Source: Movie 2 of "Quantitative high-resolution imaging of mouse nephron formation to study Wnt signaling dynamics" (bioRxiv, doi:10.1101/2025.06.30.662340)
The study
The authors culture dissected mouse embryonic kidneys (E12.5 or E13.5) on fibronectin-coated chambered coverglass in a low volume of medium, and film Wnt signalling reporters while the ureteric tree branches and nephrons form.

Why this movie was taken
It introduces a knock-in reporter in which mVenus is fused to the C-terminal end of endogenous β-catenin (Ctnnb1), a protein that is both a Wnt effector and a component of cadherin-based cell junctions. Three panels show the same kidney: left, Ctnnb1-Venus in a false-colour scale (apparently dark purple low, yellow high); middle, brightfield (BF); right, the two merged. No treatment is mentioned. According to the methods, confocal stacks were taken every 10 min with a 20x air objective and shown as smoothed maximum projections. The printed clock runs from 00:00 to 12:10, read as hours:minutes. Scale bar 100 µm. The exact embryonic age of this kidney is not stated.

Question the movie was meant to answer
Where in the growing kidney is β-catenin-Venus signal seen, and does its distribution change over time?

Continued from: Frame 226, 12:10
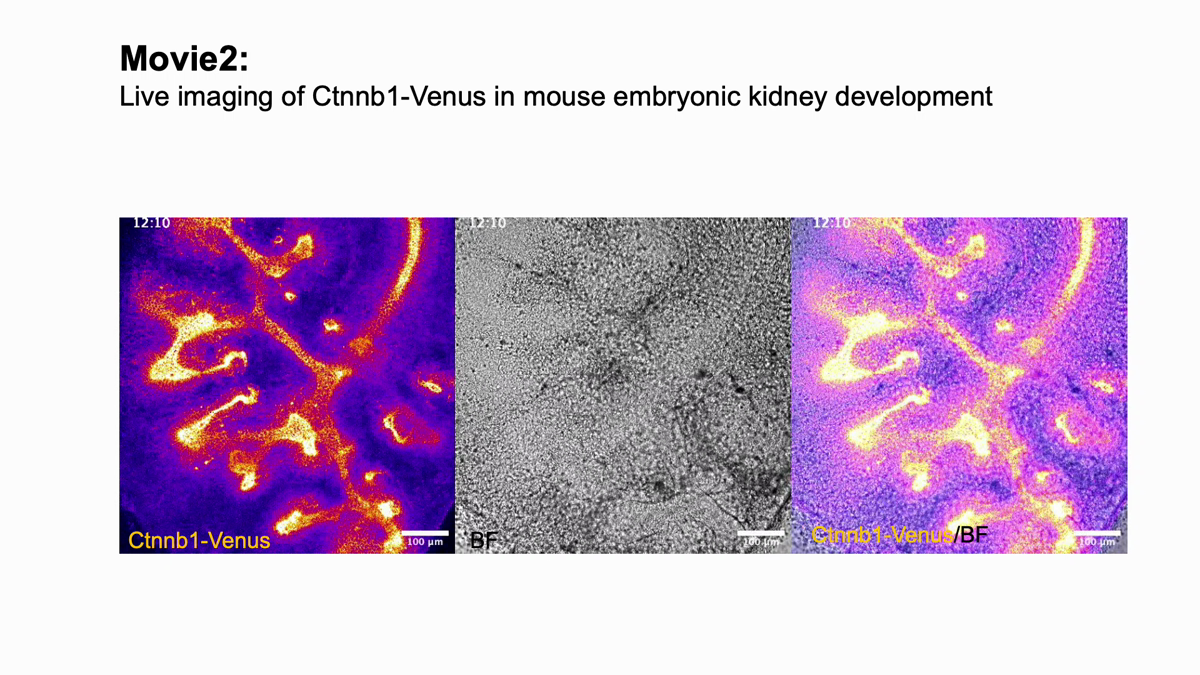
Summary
In this cultured kidney, ureteric epithelium forms a branching tree within mesenchyme, and nephrons form beside its tips. In other work, mesenchymal GDNF drives branching, while Wnt9b from the ureteric epithelium and Wnt4 help progenitors form nephrons. β-Catenin serves this system in cadherin junctions and Wnt-dependent transcription.

At 00:00, β-catenin-Venus is highest in ureteric epithelium and in one or two early nephrons; enrichment in the outer layer fades steadily over the first three hours. The explant spreads at least one-third wider by 06:30 and outgrows the field by 12:10. Meanwhile faint duct connections (03:10) become a tree.

A companion film of the same explant carries Cherry-Lef1, which separates nephrons (Lef1-rich) from ureteric epithelium (Lef1-poor). By that test the arcs curling back from the tips are nephrons. Their junctional lines brighten and, in the clearest case, extend away from the tip between about 04:00 and 08:10. Isolated bodies appearing from about 07:20 are mostly nephrons too, whereas the comma beside the marginal duct and the spot beside the stalked tip's duct are probably ureteric branches.

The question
The movie answers where the signal lies fairly clearly: β-catenin-Venus is highest along probable lumens of ureteric tips and ducts and, later, of early nephrons. It is lower in mesenchyme throughout.

The distribution also changes. Beneath the three-armed tip, a nephron whose far half is at mesenchymal level at 03:10 gains a line that is brightest beside the tip at 04:50, reaches its far end by 06:30 and is strong along its length by 09:50. This is a distal-to-proximal spread. Isolated nephrons near the trunk and below the arch brighten from 07:20 to 11:30. How much of the brightening of the ducts reflects growth, new junctions or changing β-catenin abundance is unclear, because the explant flattens and tissue shifts in depth: the trunk's inner end and some tip nephrons fade as the neighbouring duct brightens. Membrane and nuclear pools are not resolved, so Wnt activity cannot be inferred.

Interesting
1. Epithelia carry thin, intense β-catenin-Venus lines within fainter walls (00:00, 12:10). Apical junctions may be concentrated around lumens. I am fairly confident of the pattern, moderately of its cause. Co-staining for E-cadherin, ZO-1 and a basement-membrane marker in optical sections would test it.

2. Beneath the three-armed tip, Lef1 is present before the β-catenin line, and the line grows from the end at the ureteric tip. In other work β-catenin signalling and Lef1 are graded with their maximum distally [PMC4337611], and Wnt-induced progenitors need both TCF/LEF-dependent transcription and cadherin complexes to aggregate [PMC11463967]. Wnt output may therefore precede junction building. Confidence is moderate for the order, low for the causal link. Blocking Wnt secretion after Lef1 appears, while imaging both reporters, would test it.

3. The stalked duct's junction swells into a crossbar between about 07:20 and 09:50, away from the tips. It could be a dilating lumen, a lateral branch or a tilting duct; Lef1 is not enriched there, which argues against a nephron. Confidence is low. A ureteric membrane reporter with 3D reconstruction would distinguish these, and blocking Ret would test whether branching is required.

